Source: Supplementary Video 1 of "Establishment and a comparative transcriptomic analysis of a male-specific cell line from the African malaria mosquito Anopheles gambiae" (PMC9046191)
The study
The authors make a continuous cell line, AgMM, from dissociated newly hatched male Anopheles gambiae larvae (transgenic strain hb:Yob-D, males picked by their EGFP marker), and compare its morphology and gene expression with those of an existing hemocyte-like line, Sua5.1.

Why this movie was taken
It is part of the basic description of the early cultures. Live, untreated AgMM cells are filmed at passage 4, 14 days after seeding, adhering to the culture vessel in serum-supplemented Schneider's medium. Light microscopy in greyscale, with no fluorescent marker shown. The paper describes these cultures as elongated adherent cells with thread-like joined protrusions, fibre-like aggregates and multi-layered nodes. Single panel in the upper part of a white page, with printed text below that is not part of the image. Photographs were taken at 0.1 s intervals; the playback speed and total real duration are not stated, and frames repeat in the file. Scale bar 200 µm.

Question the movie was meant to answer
What do the cells and the network they form do over a short time without stimulation, and where in the field, if anywhere, does anything change?

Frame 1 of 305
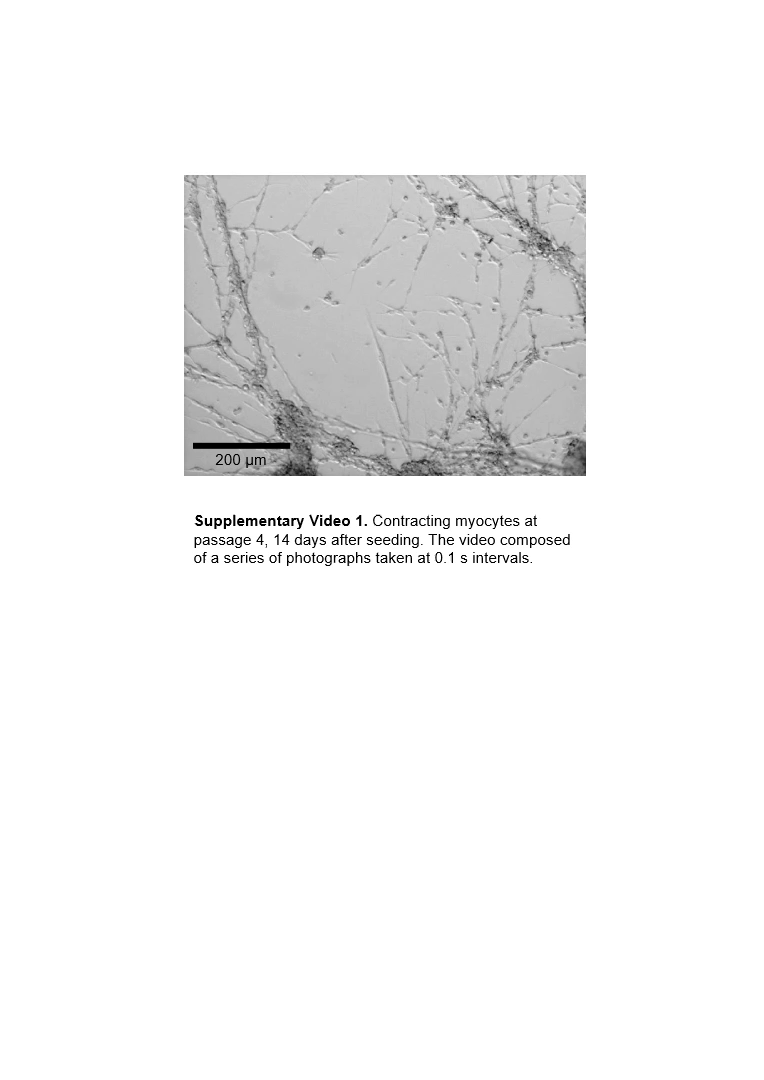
These mosquito larval cells have organised themselves into a tethered network, in which elongated cells and their thin processes join end to end into cables that meet at multilayered nodes. The thickest nodes lie along the lower margin and the upper right, where piled-up cells scatter enough light to look dark. Between them the cables border an almost bare clearing several hundred micrometres across, holding only a few rounded cells and small clusters. Straight strands between anchor points suggest that the network carries tension, probably from cell traction and adhesion, though one still cannot measure it.

The culture came from whole larvae, so several cell types may coexist. The authors' caption identifies contracting myocytes, but no marker here shows which cells these are. In insect muscle generally, depolarisation admits calcium through voltage-gated channels and triggers further release from the sarcoplasmic reticulum; calcium then lets myosin pull on actin, and its removal permits relaxation. Some muscle cells do this spontaneously, without nerves.

With no stimulus applied, the movie asks whether any cells shorten and recoil, and whether the movement stays local or is passed along the joined strands. This frame gives only the starting architecture: a well-attached, interconnected network, with contraction not yet demonstrated.

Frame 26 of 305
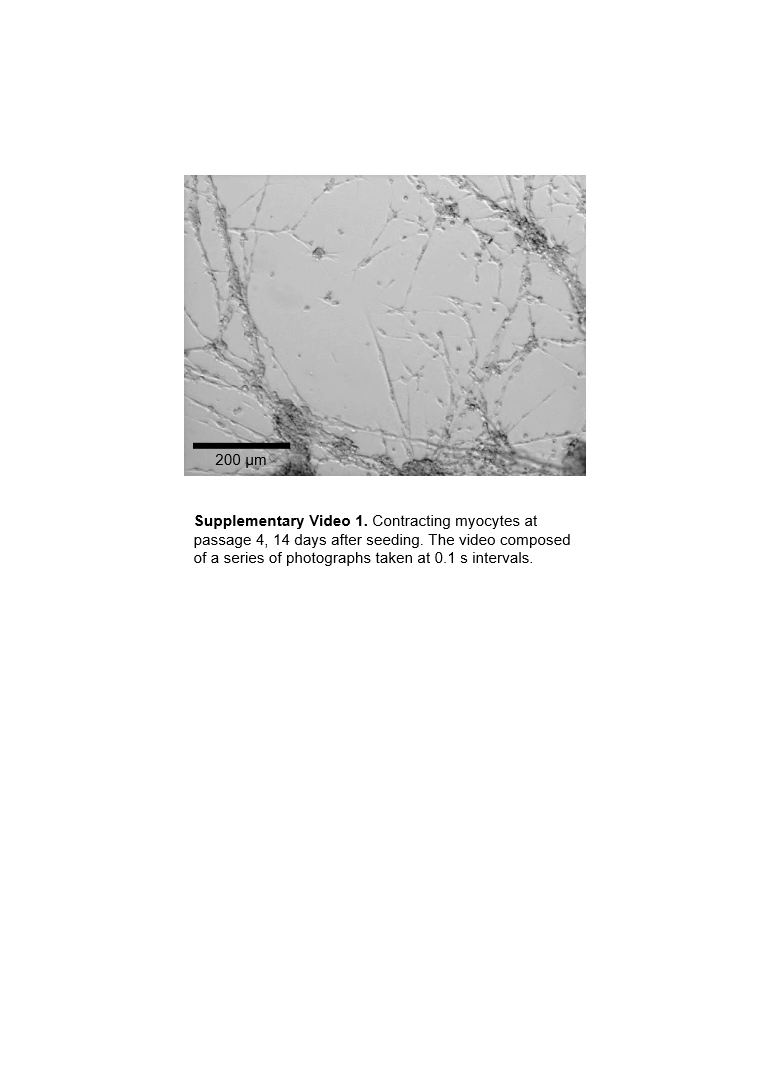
Contractile cells on both sides of the network have shortened in turn, the first evidence here of spontaneous contraction. The left cable moves first, around frame 14: it drops by about 14 µm and shifts up to 10 µm away from the clearing, and the thin strand bordering the clearing bows sharply as its anchors come closer. By frame 26 that strand is straight again and the lower cable has risen back, so this segment has already twitched and recoiled, though the upper cable stays lowered.

On the right, the upper-right node jumps about 15 µm up and toward the clearing and looks denser. The branched junction below it rises about 10 µm in the same step and another 13 µm in the next, while the node hardly moves. The strand between them has therefore shortened in its own right, and the junction was not simply dragged. The strands below rise by up to 30 µm, but the cell mass at their base moves only about 4 µm and seems firmly anchored. Isolated cells in the clearing stay in place, which rules out drift of the whole field.

Each jump is complete from one photograph to the next, nominally 0.1 s, which fits calcium-triggered actomyosin shortening in muscle and is too fast for crawling. Whether excitation or only force passes from node to strand cannot be told. Relaxation of the right-hand pull is not yet seen.

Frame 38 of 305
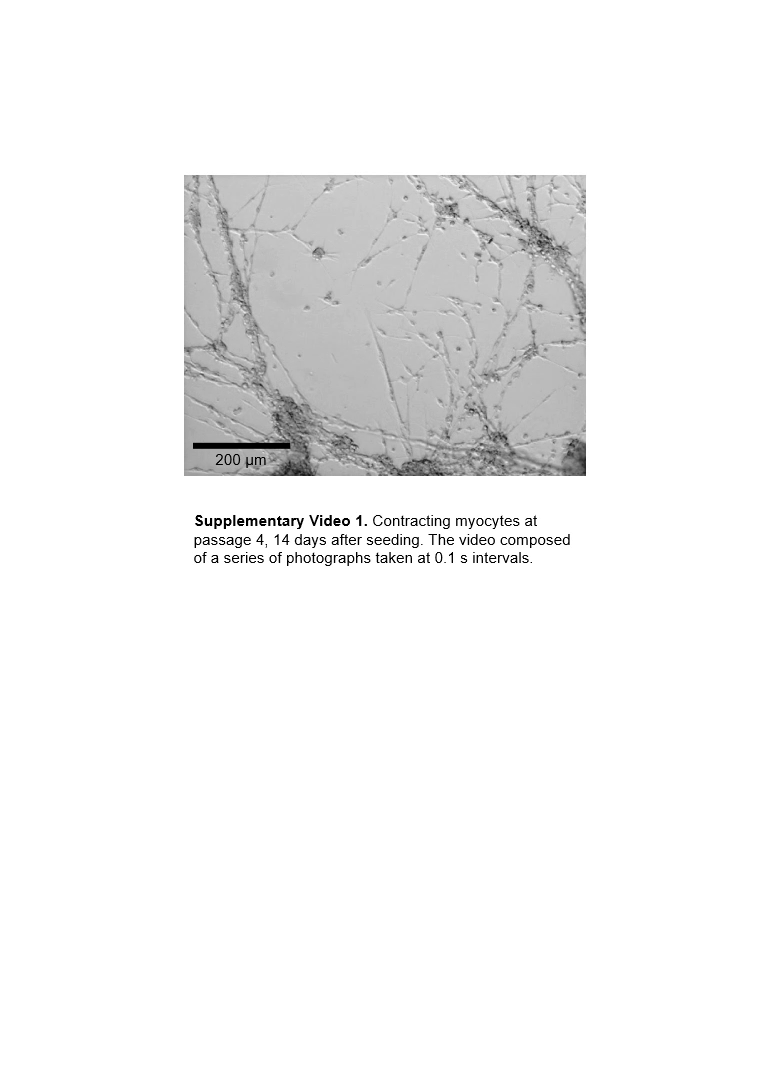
The right-hand muscle-like cells have now largely relaxed, completing the contraction-and-recoil cycle that was missing before. The upper-right node moves back down and away from the clearing by roughly 10 µm and looks less compact. The branched junction below drops about 15 µm in two nearly equal steps, yet remains almost 10 µm above its starting level. The strands under it settle by 10-15 µm. The return is thus slower than the pull and still incomplete, while cells isolated in the clearing again hold position.

Return toward the earlier layout argues against a torn strand or lost attachment, and supports a reversible twitch. In muscle generally, calcium is pumped back into the sarcoplasmic reticulum, myosin lets go of actin, and stretched elastic elements restore length; here, the taut strands and their anchors probably supply that restoring pull. Node and strand recoil over the same two photographs, consistent with mechanical coupling, though synchronous relaxation of several myocytes would look similar. The left side shifts by only a few micrometres, so this cycle is largely regional.

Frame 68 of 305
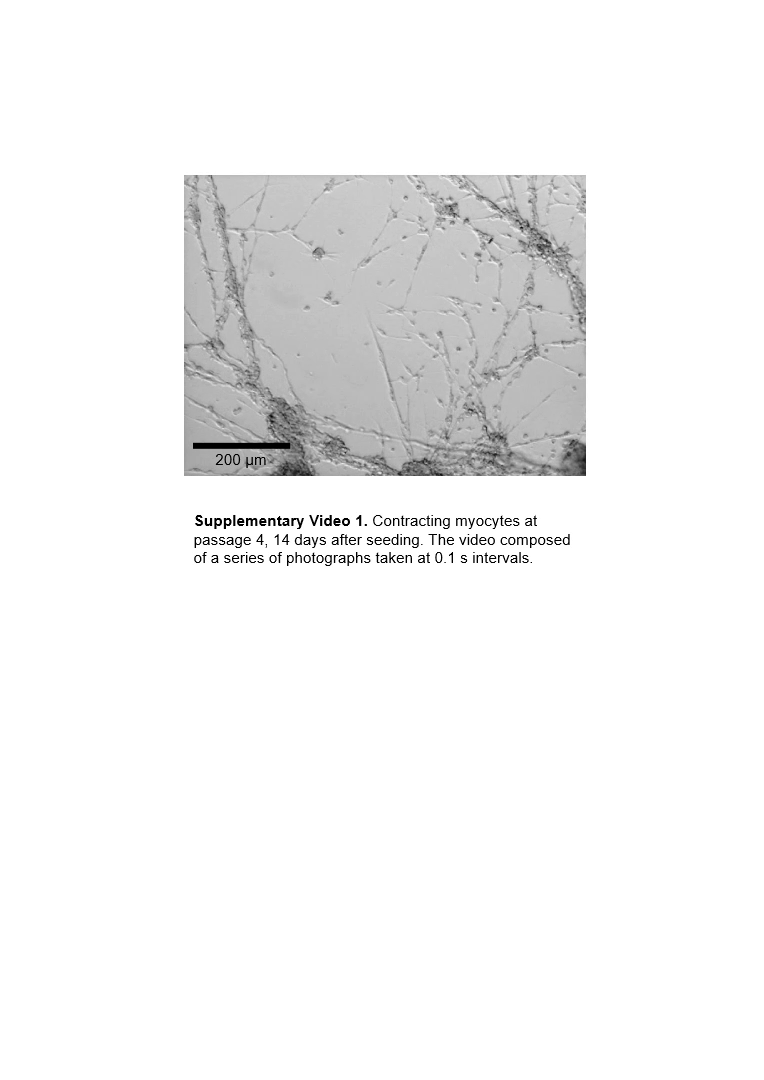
Contractile cells on the left have twitched again, while the right stays close to rest. The left cable remains extended until frame 62. Its branch point and lower cable then jump roughly 15-20 µm away from the clearing from one photograph to the next, and the lower-left node follows by about 12 µm. By frame 68 the branch point has already sprung back by about 12 µm, whereas the node and lower cables stay displaced and the thin strand bordering the clearing bows, as in the first left-hand twitch. The bow comes after the outward jump, so probably two sets of myocytes pull in succession: one along fibres running outward from the branch point, then one along the cable. The strand itself probably buckles passively as its anchors approach.

On the right, the branched junction and the strands below rise by only 4-8 µm near frame 56 and sink again, perhaps a weak local pull, while the upper-right node settles about 6 µm farther down. Different timing on the two sides favours separate pacemaking groups, each with its own calcium cycle, over one excitation wave crossing the network. Isolated cells in the clearing hold still.

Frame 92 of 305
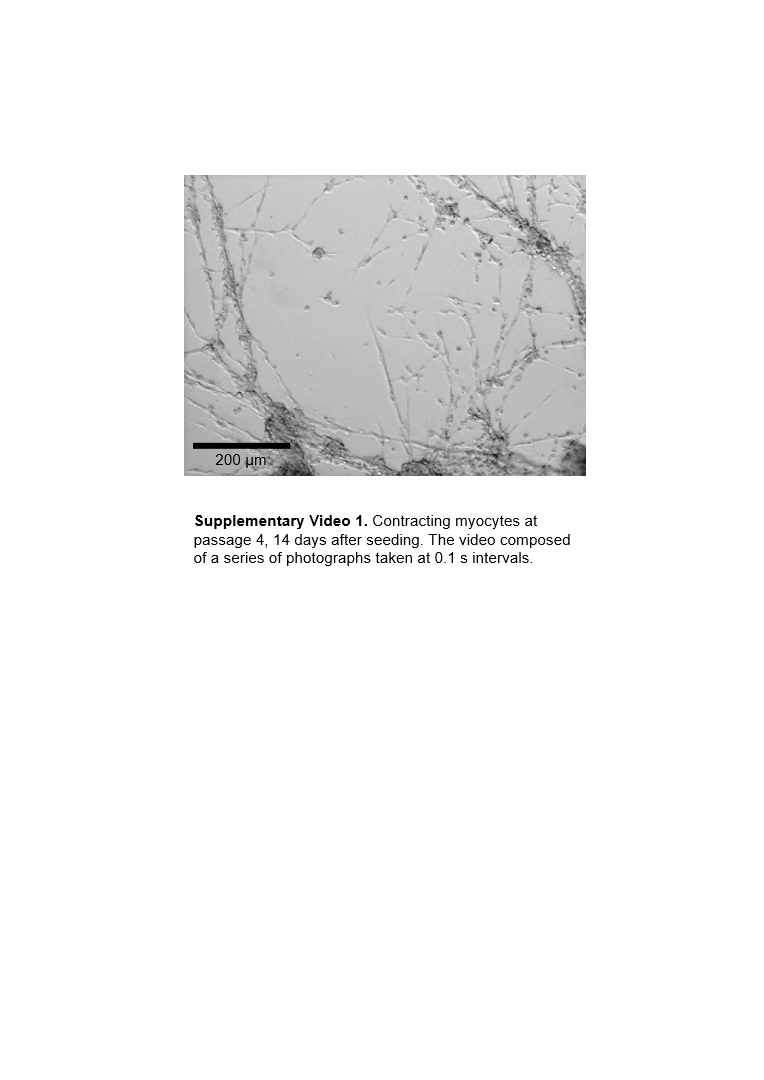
Contractile cells on both sides complete further beats in this interval. On the left, the branch point springs back about 20 µm toward the clearing and the thin strand bordering it straightens by frame 74. The cable is then drawn down and outward again and the strand bows at frame 86, before straightening by 92. Repeated bowing without a break suggests reversible shortening around the strand, probably from successive calcium rises and clearances in nearby myocytes. The left side is not at rest at the end, however: the cable and lower-left node lie 10-20 µm farther from the clearing than at the start of the movie, so other cells probably still hold an outward pull.

On the right, the branched junction and the strand above it rise by 10-12 µm at frame 80, and the strands below draw toward the lower-right mass by a similar amount. The upper-right node jumps about 10-12 µm up and becomes denser one photograph later, when the junction is already sinking. By frame 92 the node is back within about 4 µm and the junction lies slightly lower than before. Here the strand leads and the node follows, whereas the node moved first in the opening twitch. Either group can lead, which argues against one fixed conduction path and for several excitable groups along the same cable.

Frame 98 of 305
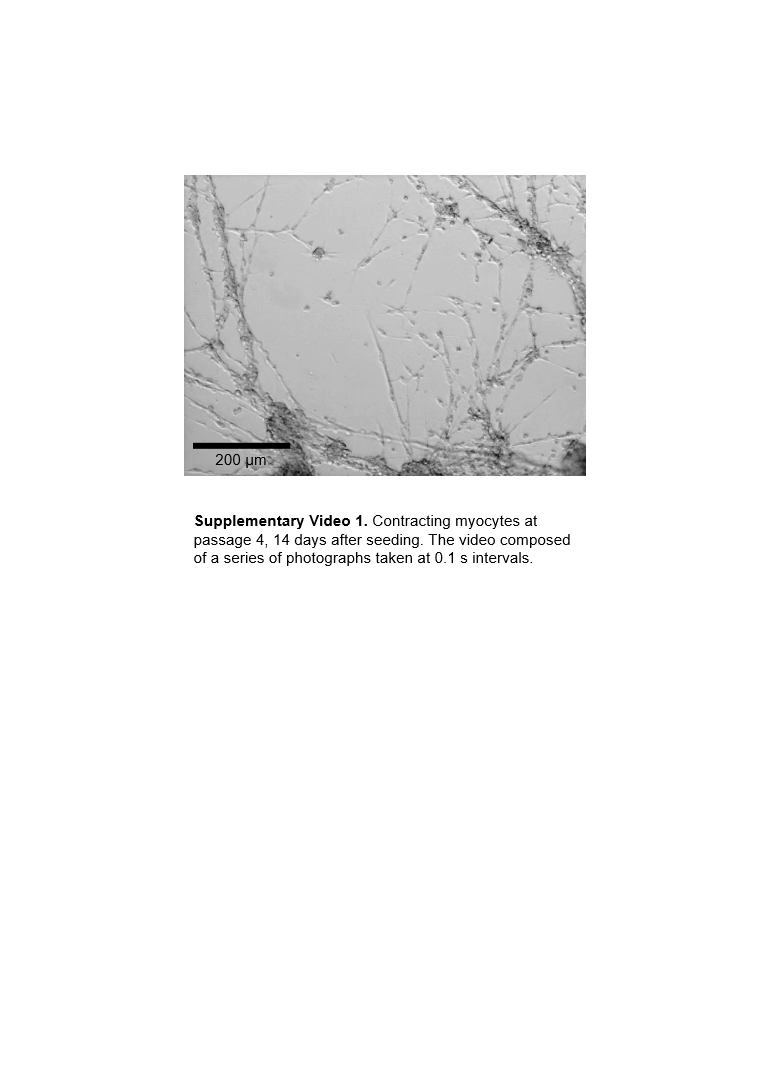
The right-hand contractile cells remain relaxed after their last twitch: the upper-right node and the branched junction below it move by no more than about 2 µm. Only one new photograph separates this frame from the last, nominally 0.1 s, so a short pause between beats is unsurprising.

On the left, the lower-left node and the cables running from it ease 2-5 µm back toward the clearing, perhaps the first sign that the outward pull is being let go as calcium is cleared. This is far slower than the outward snap that preceded it, as expected if shortening is active and return is elastic, though one small step cannot establish that. The thin strand bordering the clearing stays straight, so the cells that make it buckle are not pulling now. Weak force transmission or electrical coupling without movement would escape notice here.

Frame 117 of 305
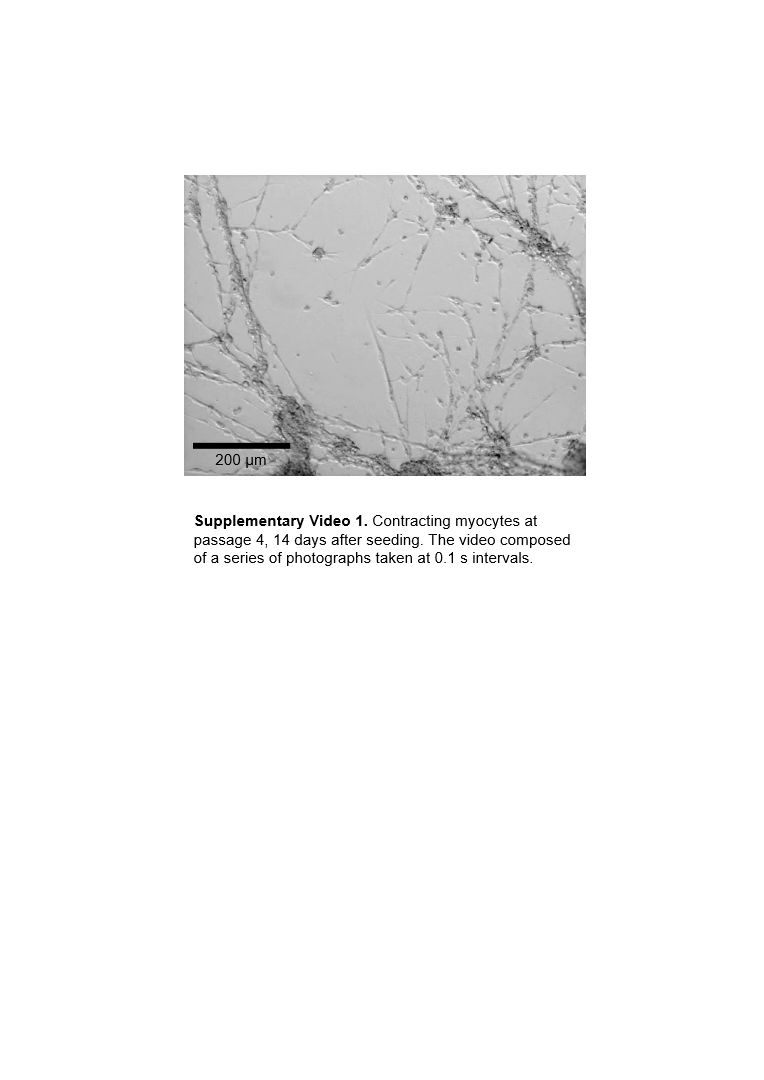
Contractile cells on the left are probably letting go of the outward pull they held before. The branch point, lower cable and lower-left node return toward the clearing through the whole interval, by 2-5 µm per photograph at first and about 10 µm in the last step, for a total of 16-20 µm. That brings them sideways to within about 5 µm of where they began the movie. A gradual return to the starting layout fits calcium clearance and elastic recoil better than a new inward twitch, though an inward pull by another group could look similar.

The last step adds something recoil alone explains less well: the branch point and cable snap up by about 11 µm, above their starting level. Myocytes in the upper cable may be shortening, or a downward pull may have been released abruptly. The thin strand bordering the clearing stays straight, consistent with its anchors being well apart.

On the right, the upper-right node and the branched junction stay within about 2-3 µm. The left thus recovers while the right is quiet, which again favours separate pacing. Isolated cells stay put.

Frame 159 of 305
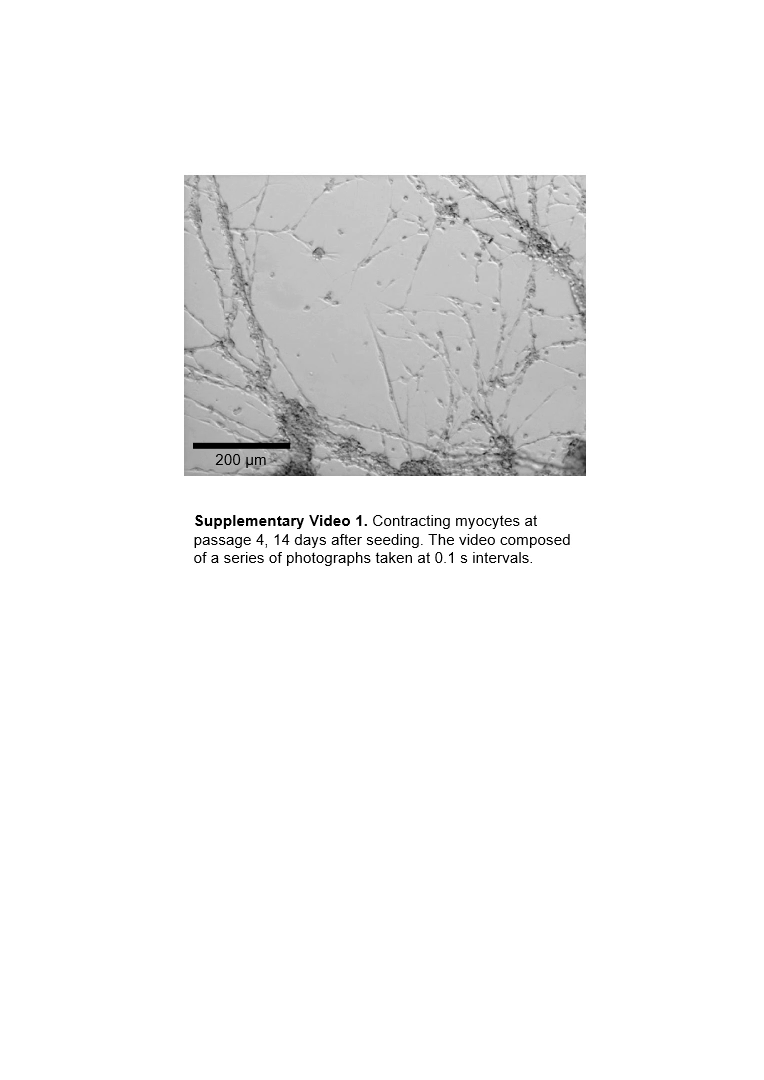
Contractile cells on the right have gone through another complete twitch. The branched junction and the strand above it rise by about 12 µm at frame 123, and the upper-right node jumps about 10-12 µm up and gathers one photograph later, recovering in the next. As in the previous right-hand beat, the strand leads and the node follows. The junction then sinks over about five photographs, nominally half a second, and ends slightly below where it began. Cultured moth muscle likewise contracts irregularly, with single contractions lasting hundreds of milliseconds (PMC3280324).

The strand between the junction and the lower-right mass lengthens during the rise and shortens back to about its former length by frame 159. Elastic recoil is enough to explain that approach of its two ends, so it need not mark a contraction there. The mass itself ends about 8 µm farther from the clearing, perhaps drawn by cells beyond it.

On the left, the branch point and cable drop by about 16 µm and move outward as the right-hand twitch peaks, and the thin strand bows slightly near frame 141. They then shift back past their starting position, 5-10 µm toward the clearing. The two sides overlap in time here, by chance, by force along the lower cables or by electrical coupling. Isolated cells stay put.

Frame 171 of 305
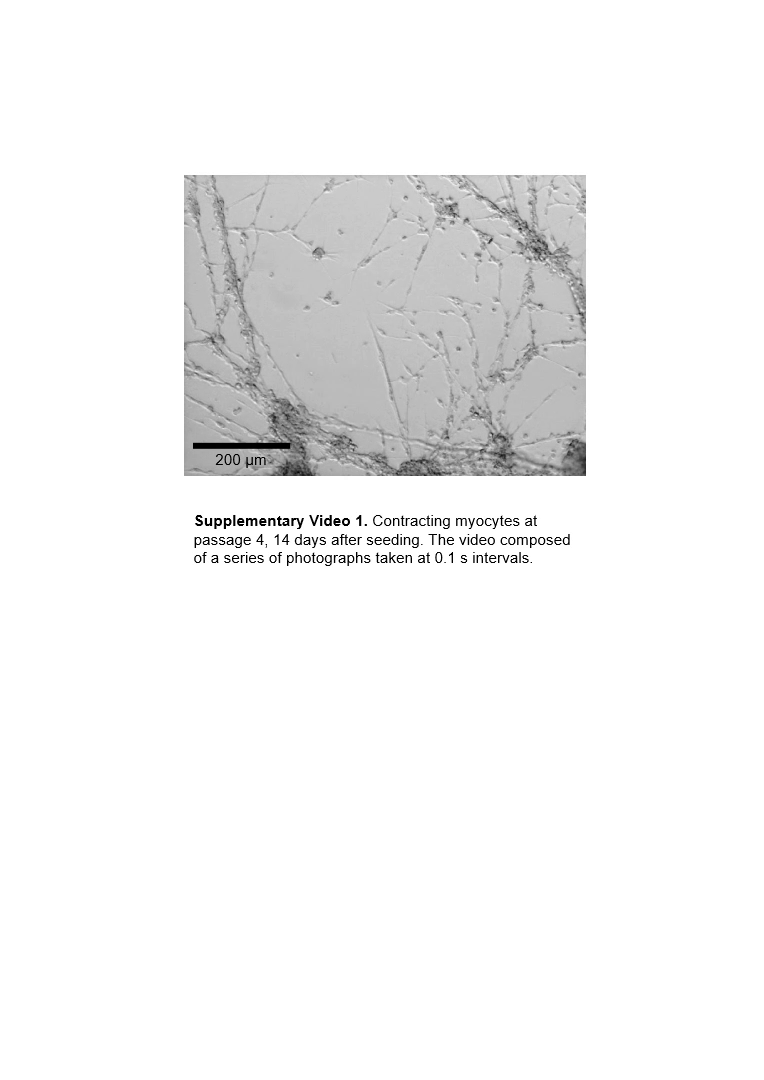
Contractile cells on the left have probably pulled the network away from the clearing again. Little moves in the first half of the interval. The branch point, lower cable and lower-left node then all jump about 20 µm outward from one photograph to the next, and the branch point and cable rise by 6-8 µm. Such a fast, shared displacement fits actomyosin shortening in fibres running outward from the branch point, as in the earlier outward jump. Sudden release of an inward pull could move them the same way, since the resting position is not known. The thin strand bordering the clearing stays fairly straight, so its two anchors must have moved together.

On the right, the branched junction and the strands above and below it creep up by 8-10 µm in small steps, while the lower-right mass shifts back only slightly. The upper-right node drifts a few micrometres without gathering, so no twitch is evident there. The left jumps while the right merely creeps, which argues against rigid mechanical coupling between the sides. Isolated cells in the clearing stay put.

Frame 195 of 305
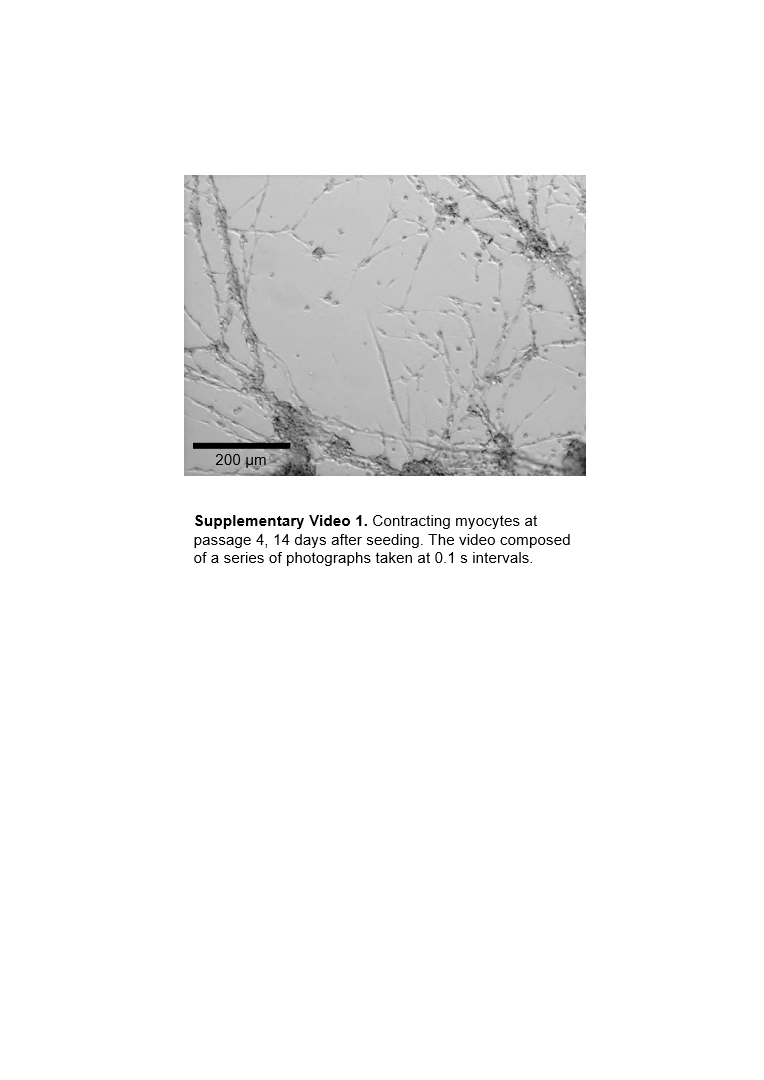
Contractile cells on the left have probably twitched along the cable, drawing it downward. The branch point first drifts about 5 µm farther outward, then drops roughly 16-20 µm and moves 8-13 µm toward the clearing, while the lower-left node shifts about 5 µm the same way. The thin strand bordering the clearing bows out into it from frame 189, as in the other downward pulls. During the outward jump just before this, the strand stayed straight, so its slackening probably reports how close its anchors are, and thus which myocytes pull, rather than contraction as such. Release of an upward pull could contribute. The strand is still bowed at the end.

On the right, the branched junction and the strands below it rise by about 12 µm at frame 189 and fall back almost as far by 195. The upper-right node stays within about 2 µm throughout and does not gather. This is a complete local twitch of the strand between node and junction, which can evidently contract without the node. It overlaps the left-hand pull, but both sides beat often enough for chance overlap. Isolated cells in the clearing stay put.

